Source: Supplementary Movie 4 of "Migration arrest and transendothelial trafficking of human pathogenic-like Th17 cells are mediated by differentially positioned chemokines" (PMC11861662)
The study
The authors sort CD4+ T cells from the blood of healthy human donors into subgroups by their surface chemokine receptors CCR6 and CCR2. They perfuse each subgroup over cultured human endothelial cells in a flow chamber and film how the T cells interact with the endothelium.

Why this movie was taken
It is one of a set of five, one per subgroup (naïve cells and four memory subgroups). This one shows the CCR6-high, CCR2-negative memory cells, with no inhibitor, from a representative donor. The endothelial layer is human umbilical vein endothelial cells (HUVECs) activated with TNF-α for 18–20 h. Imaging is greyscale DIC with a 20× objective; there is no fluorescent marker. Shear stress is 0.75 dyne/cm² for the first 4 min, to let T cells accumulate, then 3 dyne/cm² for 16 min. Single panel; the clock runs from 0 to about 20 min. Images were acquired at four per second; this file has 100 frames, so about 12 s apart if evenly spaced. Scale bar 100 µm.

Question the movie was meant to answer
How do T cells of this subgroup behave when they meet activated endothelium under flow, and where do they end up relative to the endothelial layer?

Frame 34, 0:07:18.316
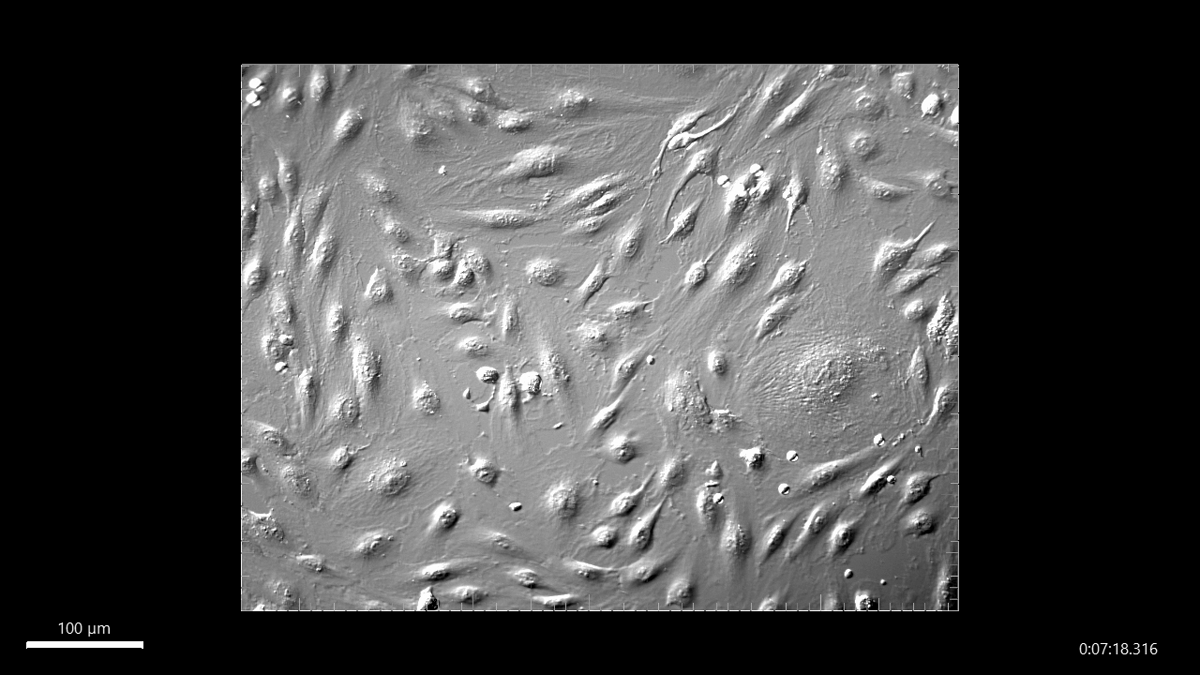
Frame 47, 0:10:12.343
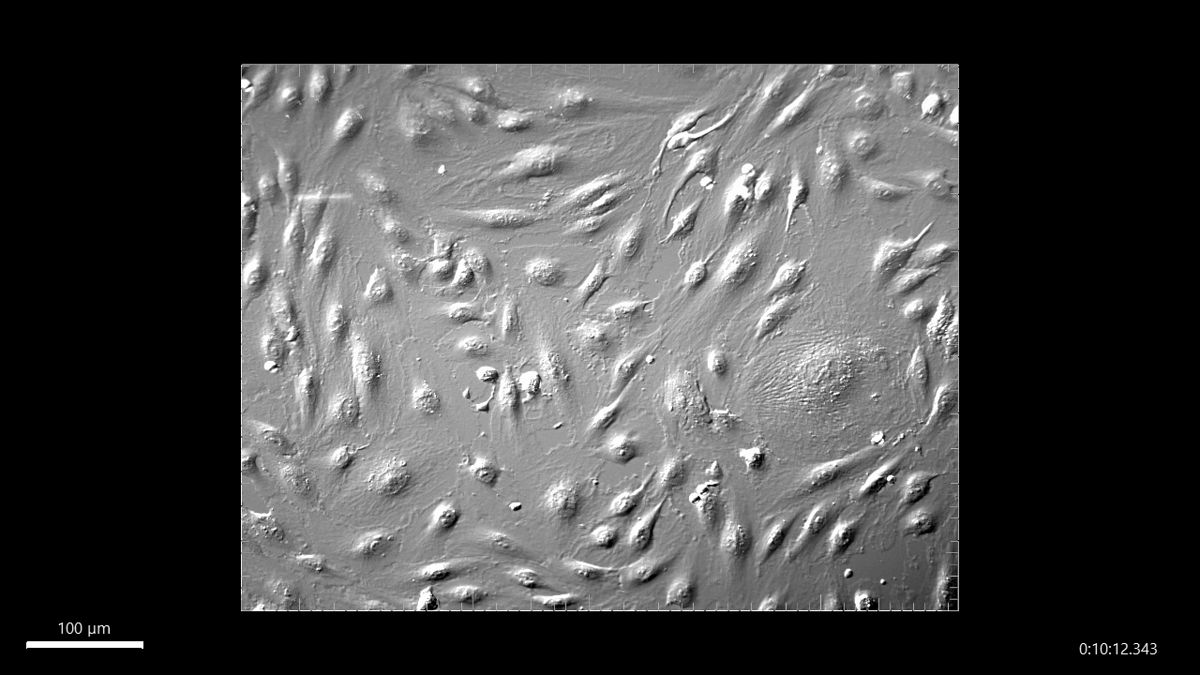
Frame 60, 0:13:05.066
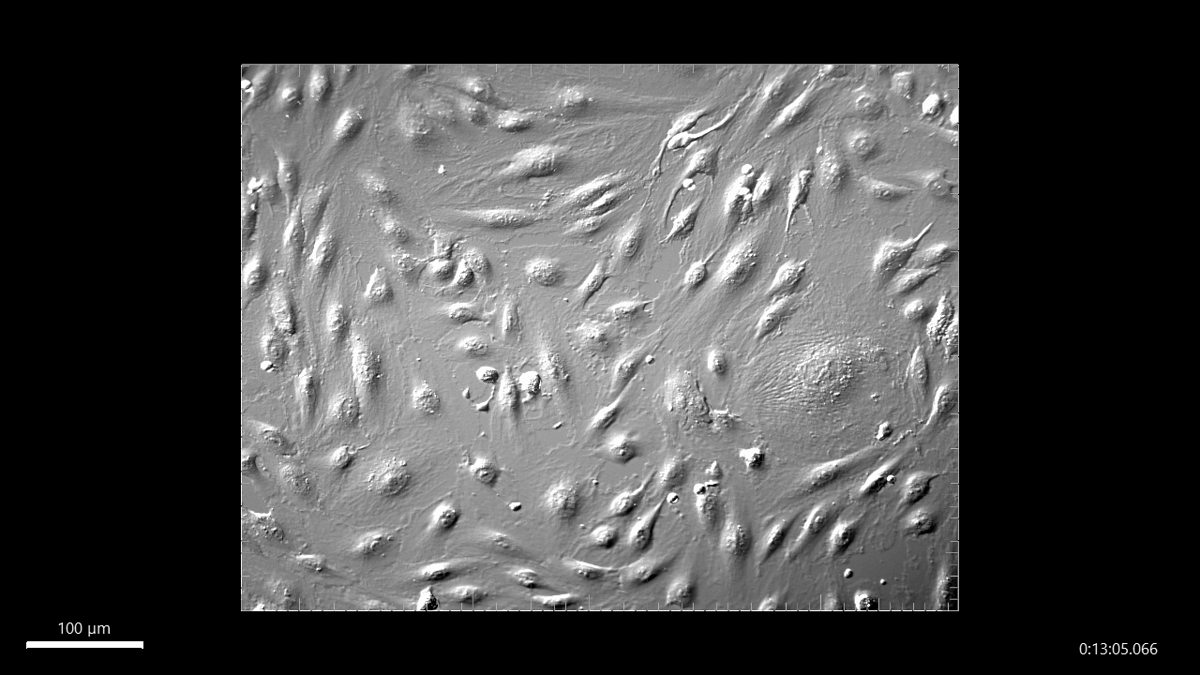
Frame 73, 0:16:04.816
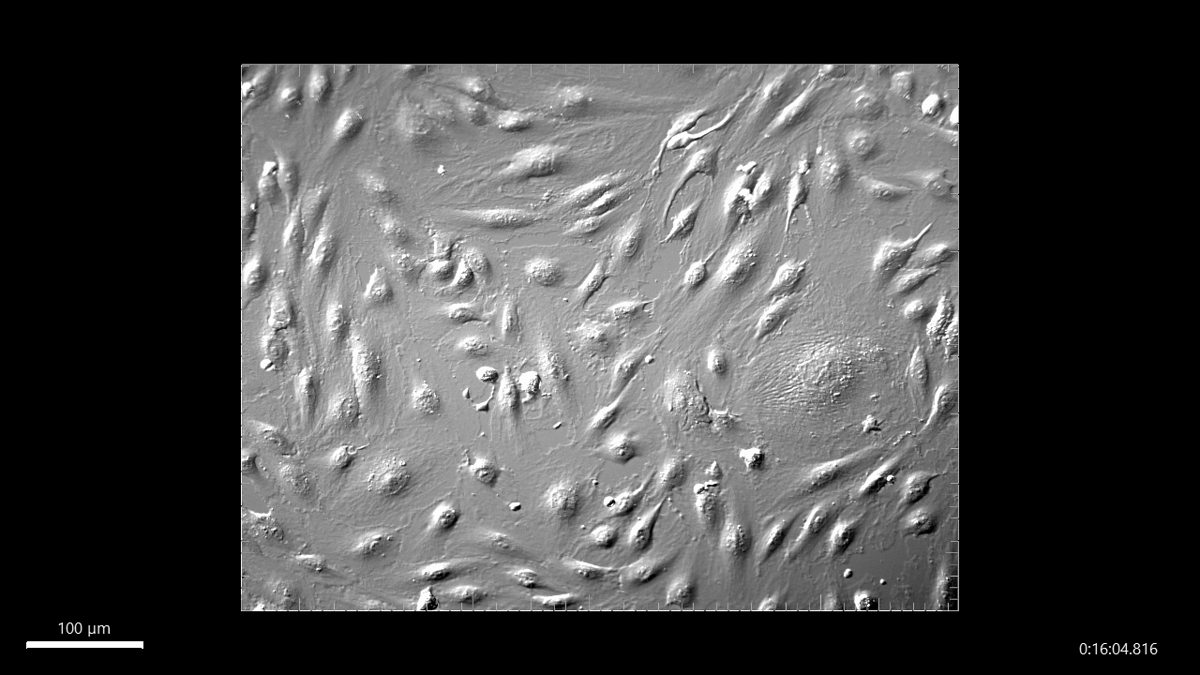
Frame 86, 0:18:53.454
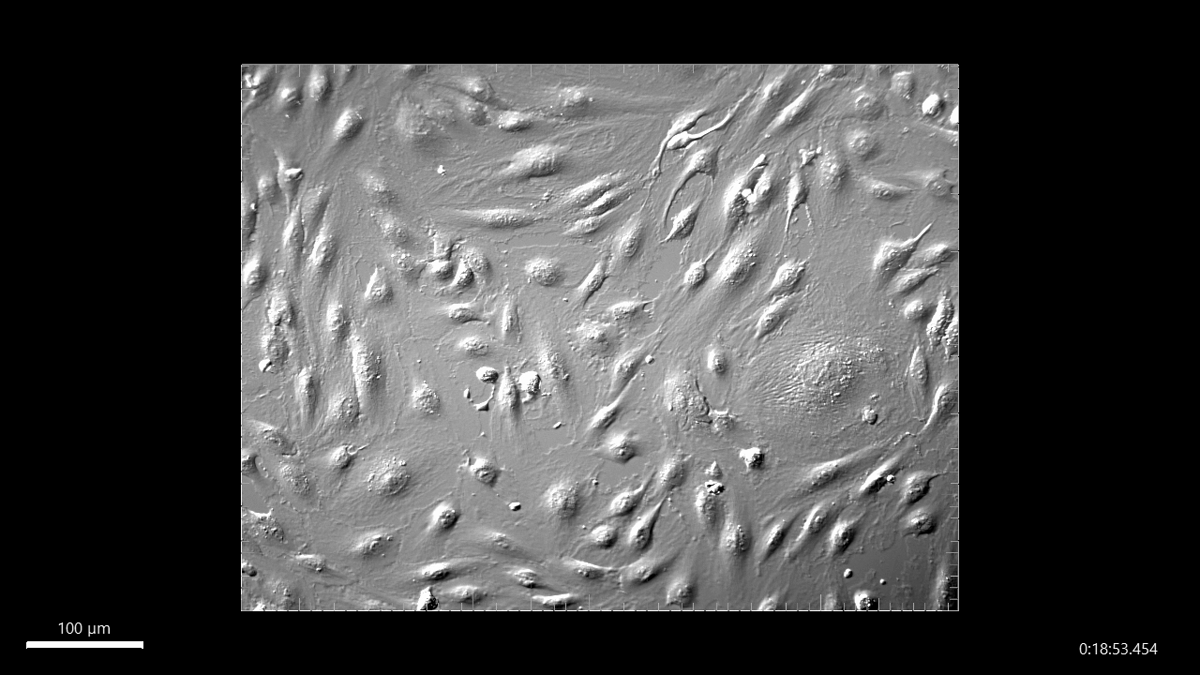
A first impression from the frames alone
A captured T cell seems to travel hidden along one HUVEC and come out at its other end as a flat, lobed cell. Seen: a round T cell held on the HUVEC's body loses its outline from about 7:05. The HUVEC then looks brighter and bulkier, takes on a lumpy profile toward its upper, upstream end by 12:30-13:05, and a low, irregular cell separates from that end by about 16:00 while the HUVEC thins again. The exit lies tens of micrometres from the capture site, mostly across the flow. Inference: the T cell crawled along the HUVEC's long axis, under it, in a pocket of it, or closely moulded on top. The HUVEC's long axis may therefore act as a guide. It is also the clearest case where a cell lost from view need not have detached.

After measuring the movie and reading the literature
T cell slides along a vessel-lining cell
A T cell that seems to vanish on a vessel-lining cell can be followed as a moving bulge along that cell and out of its far end as a flat, lobed cell; crawling underneath is the likeliest reading, but the movie cannot prove it is underneath.

It is not settled whether this T cell went under the HUVEC. The movie has no depth information, and the darkening by which the authors score crossing is incomplete here.

What is seen, in one T cell on one HUVEC, is clear. The cell settles on the HUVEC's left edge at about 3:20-3:29, stays round until about 7:05, then loses its outline. For frames 42-50 it cannot be told apart from the HUVEC. A ridge then rises on the upper right, becomes a lobed cap, and by about 16:00 is a flat cell free of the tip. The kymograph that the first reader proposed shows one continuous band: 38 µm between frames 41 and 91, at 3.1 µm/min, r = 0.986, with nothing comparable on three parallel axes. Drift is negligible and no other T cell arrives. So a cell lost from view on a HUVEC need not have detached. The band is weakest at frames 36-44.

Crossing and then crawling beneath is the likeliest explanation, about 65%. Movie 5, the subset that crosses freely, gives one measured parallel: a bulge passes continuously across a HUVEC nucleus and comes out flat. A possible second case lies at the left edge of the main movie. Against it, 2 of 2 measured Movie 5 cells lose all their saturated pixels, while 0 of 2 in the main movie do; the focal cell drops only from 90 to 21-47. That test is weak here, because 2 of 10 untouched HUVEC patches are saturated too. A cell flattened on top remains a real rival, about 30%. Z-stacks or interference reflection would decide.

That the HUVEC's axis guides the cell is untested. One path follows it and continues past the tip; the measured Movie 5 path is oblique. It would hardly be new: mouse T cells beneath aligned endothelium follow the alignment, shown by DIC with interference reflection, and T cells crawl there flat and slowly. What is left is one human example across the flow.

The paper's text says that only the CCR2-positive subset crosses, but Fig. 4a plots a few crossings per field for the subset in this movie, and Fig. 5 also shows low values. If this is a crossing, it fits the plotted data; only the sentence is stricter than the plot. Whether the authors counted this cell cannot be told. Supplementary Fig. 6b and the Source Data could not be opened.

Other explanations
1. Crawling flattened on top, closely moulded to the HUVEC (about 30%). For: bright, partly saturated lobes persist and extremes are nearly unchanged. Against: no outline of its own at frames 42-50; looks like Movie 5 cells at the nucleus. Needs z-stack or IRM; cannot be run.
2. Detachment and replacement by another T cell (about 3%). For: frames about 13 s apart, band weakest at 36-44. Against: continuous band, no arrival seen.
3. HUVEC shape change, focus or drift (about 1%). For: focus change at frames 20-23. Against: a separate cell leaves; drift negligible; parallel axes flat.
4. Inside a pocket of the HUVEC: not separable from beneath, included in the 65%.
HUVEC axis as guide: not shown. 1 path here follows the axis and keeps its heading past the tip; 1 measured path in Movie 5 crosses a nucleus obliquely.

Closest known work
Nearest: PMC4800500 (opened). Mouse CD4+ T cells on TNF-activated bEnd.3 endothelium under flow; DIC, checked with IRM, shows cells going under and crawling there, in nearly straight paths along the endothelial alignment, mostly passing around nuclei. Same: DIC sequence, crawling beneath, travel along the long axis. Different: mouse cells, endothelium aligned on nanogrooves with flow along it. Left as new: at most one human CCR6high CCR2- example across the flow that seems to pass within the nuclear bulge, depth unproven.
PMC5810271 (opened in passages): T cells under endothelium are flatter and slower and pass between endothelial focal adhesions. Same flat slow form; different readout.
PMC8167051 (abstract only): neutrophils steer round focal adhesions beneath endothelium.
PMC5869018 (abstract only): human MAIT cells using CCR6, CCR5 and CCR2 on activated endothelium.

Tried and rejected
Other tailed HUVEC in the lower field: its T cells stay round and drift past, not the case. HUVEC brightness as a sign of a hidden cell: change small and confounded by focus. Darkening as proof of being underneath: came out incomplete (0 of 2 in the main movie, 2 of 2 in Movie 5), and untouched HUVECs saturate in 2 of 10 patches. The patch measure is also noisy: for one T cell rolling on top, fixed patches gave 101, 42, 4 and 37 saturated pixels, the low one probably because the patch was misplaced. Replacement by a new cell: none seen. Axis guidance: one path for, one against. Not attempted: counting all crossings per movie; occlusion of HUVEC surface detail, because the exit area is nearly featureless (std 5.7).

